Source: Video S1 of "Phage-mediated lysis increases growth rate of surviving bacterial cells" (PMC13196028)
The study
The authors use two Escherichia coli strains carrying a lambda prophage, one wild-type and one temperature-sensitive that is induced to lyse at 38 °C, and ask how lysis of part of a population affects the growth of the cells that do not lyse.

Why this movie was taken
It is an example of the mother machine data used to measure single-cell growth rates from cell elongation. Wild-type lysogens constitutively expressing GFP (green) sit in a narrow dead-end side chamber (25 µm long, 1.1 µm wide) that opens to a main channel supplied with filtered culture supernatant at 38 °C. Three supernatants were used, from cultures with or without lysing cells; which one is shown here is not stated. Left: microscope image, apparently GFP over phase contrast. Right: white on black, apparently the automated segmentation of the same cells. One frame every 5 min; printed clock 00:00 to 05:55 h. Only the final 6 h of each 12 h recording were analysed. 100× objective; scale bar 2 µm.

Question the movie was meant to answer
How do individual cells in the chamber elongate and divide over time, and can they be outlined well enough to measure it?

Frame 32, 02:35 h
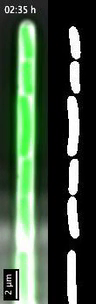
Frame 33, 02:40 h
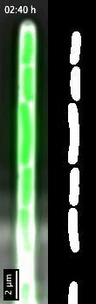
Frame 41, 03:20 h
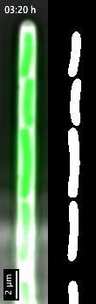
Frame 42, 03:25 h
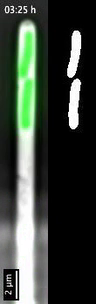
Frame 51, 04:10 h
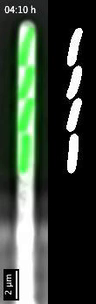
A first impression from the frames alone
A wild-type lysogen, not the temperature-sensitive strain, probably lyses among growing kin. Seen: a long GFP-positive rod of about 5.1 µm at 03:20 h has lost all GFP and its outline at 03:25 h. Irregular dark, non-fluorescent material lies mainly where its outer half had been. Established: wild-type CI is not inactivated by 38 °C, but RecA-stimulated CI cleavage can induce single lysogens spontaneously. Inference: spontaneous induction is plausible. If this happens in other chambers, the supposed non-lysing reporter strain adds its own lysis products and loses cells during growth measurement. The burst was not caught and no rod-shaped ghost is seen, so SulA toxicity, other death, or washout leaving debris remain possible.

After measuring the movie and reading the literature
Reporter bacterium slows for an hour, then bursts
In one chamber, one bacterium of the strain meant not to burst fell to less than half its growth rate, failed to divide, and about 65-70 minutes later vanished within five minutes leaving debris; its own dormant virus is a plausible but untested cause.

This is one event in one cell; no second movie exists and no test of its cause can be run from the file.

The strain used to report growth was chosen because its prophage should stay asleep at 38 °C. In this chamber one of its cells very probably lysed. A rod of about 5 µm, present at 03:20, is absent from both the image and the segmentation at 03:25. Non-fluorescent material lies where its outer half had been, stays still for about 40 min, and is gone once the next cell grows into it. The first reader's observation holds, with two corrections: one dark spot is a permanent wall mark, and two cells nearer the mouth vanished in the same interval.

The stronger evidence comes earlier. The cell's elongation breaks at about 02:14, from 0.47 to 0.22 per hour, 66-71 min before it is lost; by mask area the break is about 10 min later. Of 19 measurable tracks it alone slowed: its slowest 50-min window is 0.21 per hour, the other 18 are 0.44 or more. It did not divide for 135-140 min, although its sister divided at about 80 min, and it widened. The nearer lost neighbour grew normally to the end, which does not suggest shared sickness; it may have been pushed out, or all three may have been washed out. Debris in the footprint and a nearly unmoved inner neighbour favour lysis.

Was it phage? That is inferred. Filmed lambda lysogens in minimal glucose lyse 70.3 ± 6.3 min after induction, lambda Kil blocks division, and 0.28% of untreated wild-type lysogen cells carry lytic transcripts. Against it, GFP was designed to switch off and be degraded on induction, yet the unsaturated halo rose about 1.7-fold, starting before the growth break, and did not clearly fall. Its accumulation did nearly stop at the break (hand calculation), which either explanation allows. No ghost is seen, although lambda ghosts at least temporarily keep a rod shape. I put lysis at 0.87 and lambda as cause at 0.45, about equal to other death.

The paper does not report this. It calls these lysogens non-inducible, built a cyan lytic reporter, and imaged only GFP and phase contrast. The dying cell's track (R2 0.967) would pass its filter, but one cell among thousands changes nothing. Nearest known work is PMC3166277. What remains new is a single suggestive live trace. Counting slow-then-lost cells across chambers, with the cyan channel and prophage-free and recA controls, would decide it.

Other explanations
Non-phage death: DNA-damage/SOS arrest, envelope failure, or expression/plasmid burden (about 0.42). For: slow growth, no division, widening, and halo GFP rising about 20 min BEFORE the growth break with no clear later fall. Against: SulA alone need not halve elongation or burst a 5 µm cell (inference); wall-synthesis block leaves growth nearly unperturbed until lysis, unlike X. SOS and phage induction can coexist.
Washout with debris left behind (about 0.11). For: the column is shifted slightly outward in frame 41 and three cells go together, one of them healthy. Against: X lay well inside a dead end, M2 hardly moved, debris sits in X's footprint, X alone was slow. No washout from this depth was available in the movie as a comparison.
Segmentation, display or splice artefact (about 0.02): image and mask both lose the cell, and adjacent frames are continuous.
Phage or enzymes in the supplied supernatant: low. Lysogens are immune to superinfection and neighbours kept growing, though the authors name lytic enzymes as a limitation.
Temperature-sensitive contaminant: very unlikely; the cell is GFP-positive and its sister lineage keeps growing at 38 °C.

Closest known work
NEAREST: PMC3166277 (opened): single thermally induced lambda lysogens filmed to lysis, 70.3 min in minimal glucose. Same: timing scale and sudden loss. Differs: deliberate induction of a temperature-sensitive repressor; no mother machine; no single-cell growth trace in the passages read.
PMC11253608 (opened): spontaneous induction of wild-type lambda, cro transcripts in 0.28% of cells. Same: untreated wild-type lysogens. Differs: fixed snapshots and bulk phage.
LEFT AS NEW: only a single live trace of one wild-type lysogen slowing, not dividing, then being lost, with phage cause unproven.
PMC10865782 (opened): lambda ghosts at least temporarily keep a rod shape; none is seen here.
PMC3961180 (opened): Kil blocks division and delays lysis.
PMC9136515 (opened): high-SOS cells in a mother machine delay or stop division; a non-phage model for part of the phenotype.
PMC4848623 (opened): RecA sets lambda spontaneous induction frequency.
PMC10350831 (opened): growth nearly unperturbed until lysis when wall synthesis stops.
PMC2147009 (opened): host biosynthesis and energy genes fall by 60 min after lambda induction.
My searches covered titles and abstracts only.

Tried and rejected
Reading GFP inside cells: rejected, G clipped at about 250; halo used instead.
First mask-to-image registration was wrong and its per-cell intensities discarded; redone at offset -48.
Slopes crossing a division (G and H) and truncated at the mouth (C2) are ignored.
Free-GFP cloud after the burst: none; background green equals red within about 2 units in frame 42. This is neutral, since GFP can diffuse out within 5 min.
All dark marks as debris: rejected, one is a fixed wall mark.
Pre-lytic slowing in the nearer lost neighbour: none, which counts against a shared lytic cause for the three losses.
GFP fall expected from the lytic switch: not seen, counts against phage.
Rod ghost: not seen, counts mildly against lambda lysis.
Scale-bar length not cleanly recovered, so micrometre values are approximate.

